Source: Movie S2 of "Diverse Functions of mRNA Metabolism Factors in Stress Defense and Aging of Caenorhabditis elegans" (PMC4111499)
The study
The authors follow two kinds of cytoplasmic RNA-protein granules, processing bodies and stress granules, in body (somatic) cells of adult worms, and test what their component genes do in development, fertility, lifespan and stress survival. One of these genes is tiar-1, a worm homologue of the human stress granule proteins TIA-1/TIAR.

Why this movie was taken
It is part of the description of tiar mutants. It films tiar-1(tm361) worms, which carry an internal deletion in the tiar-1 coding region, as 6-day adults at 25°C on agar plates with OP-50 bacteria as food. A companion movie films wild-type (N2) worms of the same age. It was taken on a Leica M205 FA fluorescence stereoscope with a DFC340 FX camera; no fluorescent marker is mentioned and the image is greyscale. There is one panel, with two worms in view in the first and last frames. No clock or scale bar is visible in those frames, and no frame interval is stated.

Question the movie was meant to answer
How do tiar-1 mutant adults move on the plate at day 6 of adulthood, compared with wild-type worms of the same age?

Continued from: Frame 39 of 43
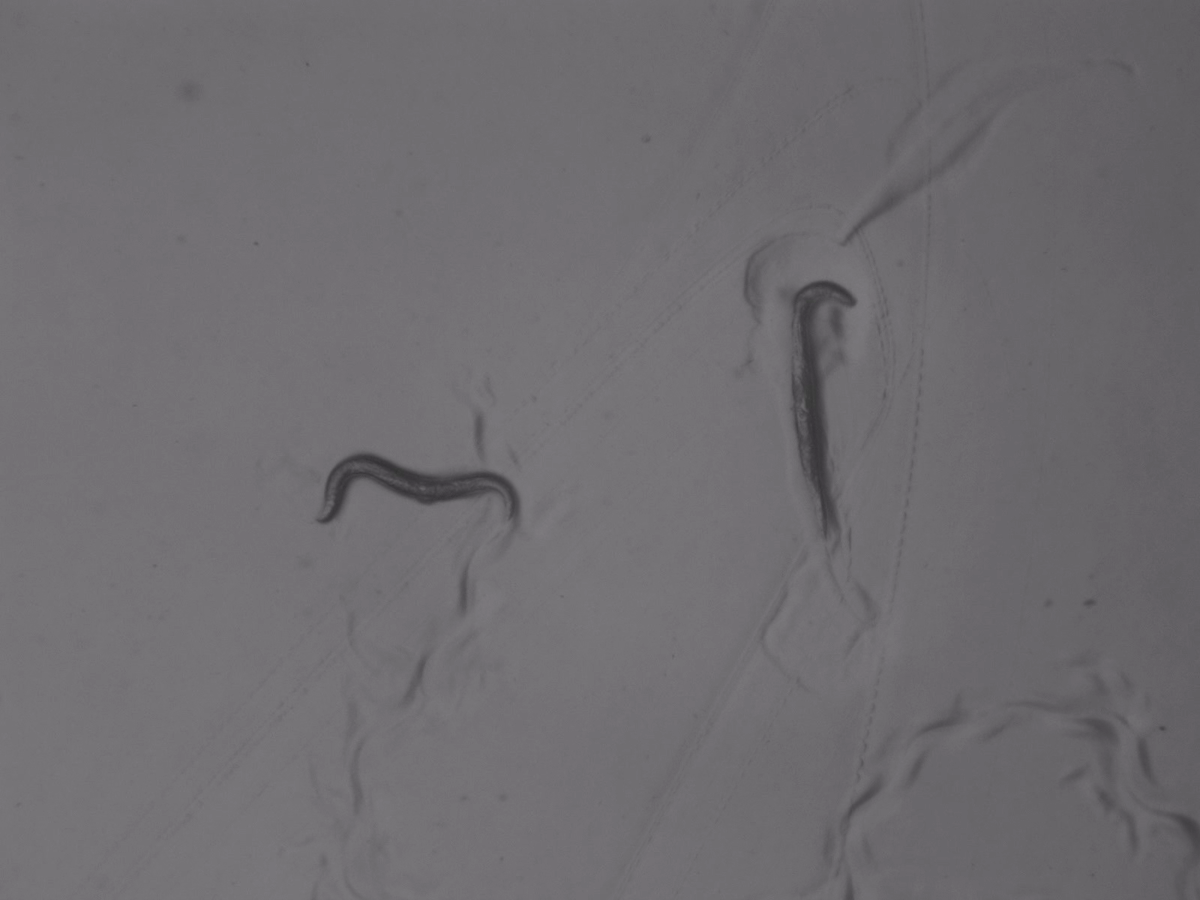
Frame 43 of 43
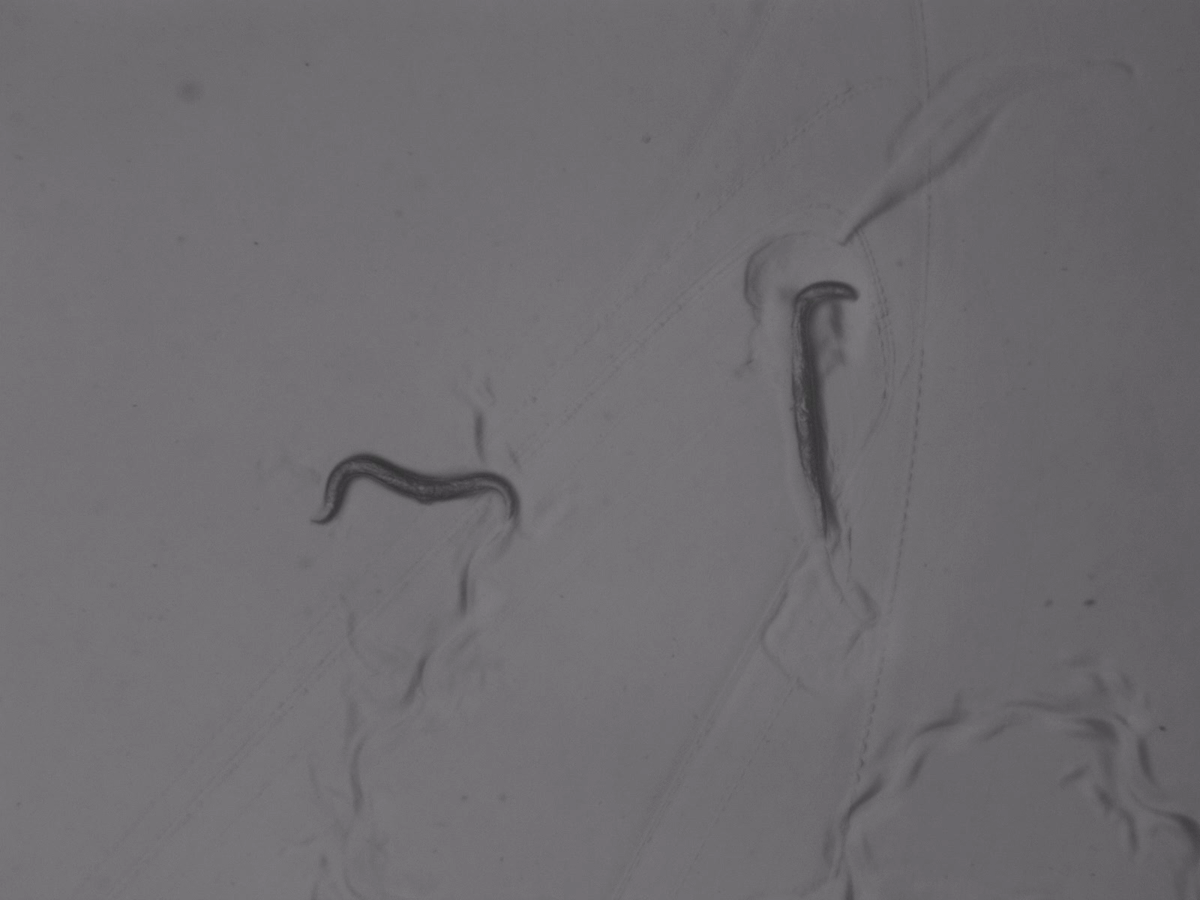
The straight-bodied mutant runs its head muscles through one more release and begins another contraction, so anterior drive lasts to the end of the movie without recruiting the trunk. The nose opens over about two frames until its tip turns very slightly past straight, lies straight for about a frame, then starts to curl inward again. That slight overshoot hints that outer nose muscle can contract too, while the neck stays bent, either by lasting contraction or because it keeps its set.

The second mutant holds its outward counter-bend, perhaps slightly deepened, and creeps on more slowly. Since the first frame it has slid forward by about 9% of its length, nearly one body width.

One mutant therefore retains a weak, working body wave and the other shows none. This spread could come from individual differences in ageing of the body motor system, but the immobile worm may only be resting on food, and the slow one may be dwelling. Linking either to loss of tiar-1 needs many animals beside age-matched wild type, a touch test and rescue of the gene; granules were not observed here.

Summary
Crawling needs motor neurons to contract body-wall muscle alternately on the dorsal and ventral sides, and the resulting bends must pass along the body to push against the agar. Nerve-ring motor neurons can move the head separately. Times are in frames because no interval is stated.

The two tiar-1 mutants differ. The straight-bodied worm moves only its head and neck. It deepens its bend from a shallow tilt (frame 1) to a hook (frame 5), then opens and closes its probable nose irregularly, in cycles of about three to six frames, while the neck bend deepens gradually (frames 21 and 33). Its midbody and tail stay still.

The second worm crawls very slowly. Its body slides forward through a nearly fixed S by about 4% of its length by frame 15 and 9% by frame 43, with stalls near frames 18, 26 and 32. Its nose swings outward and inward as it goes, ending in an outward counter-bend (frames 39–43). The bends therefore still travel tailward along its body. Ageing of the body motor system or low arousal on food could explain both the slowness and the difference.

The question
The movie answers partly. On day 6 one tiar-1 mutant bends only its head and neck, and the other creeps forward by less than a tenth of its length in 43 frames. In the companion movie, a wild-type worm of the same age passes full bends along its body and travels a little more than its own length in 44 frames. If the frame intervals match, which is not stated, the moving mutant is more than ten times slower. This fits impaired movement, but only two mutants and one wild-type worm are compared, the wild-type plate is far more heavily tracked, and no touch test shows what the mutants can do when roused. Nor does the movie show that loss of tiar-1 is the cause, or whether neurons, muscle or arousal are responsible. A later study reported a linked mutation in the original tm361 strain that worsens its infertility [PMC4825639], so rescue or an independent allele would matter.

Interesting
First, two mutants from the same plate are in different motor states: bending stops behind the neck in one and passes along the whole body in the other. Ventral-cord drive or trunk muscle may fail earlier in some individuals, or one may simply be resting. Touch tests, calcium imaging of motor neurons and muscle, and optogenetic muscle stimulation could separate these.

Second, the S-shaped worm's advance is stepwise and tends to stall when its nose swings in toward straight. A shared forward drive could set both, or the nose could simply follow the body's push. My confidence is low to moderate, from a few steps in one animal. Imaging head and body motor neurons together would test it.

Third, curved marks flank the straight-bodied worm's head on both sides, although during the movie it bends almost entirely to one. They may record earlier, wider sweeps, made while the body already stayed put. My confidence is low, since handling could mark the plate. Time-lapse from placement on a fresh lawn would show whether marks form as movement declines.

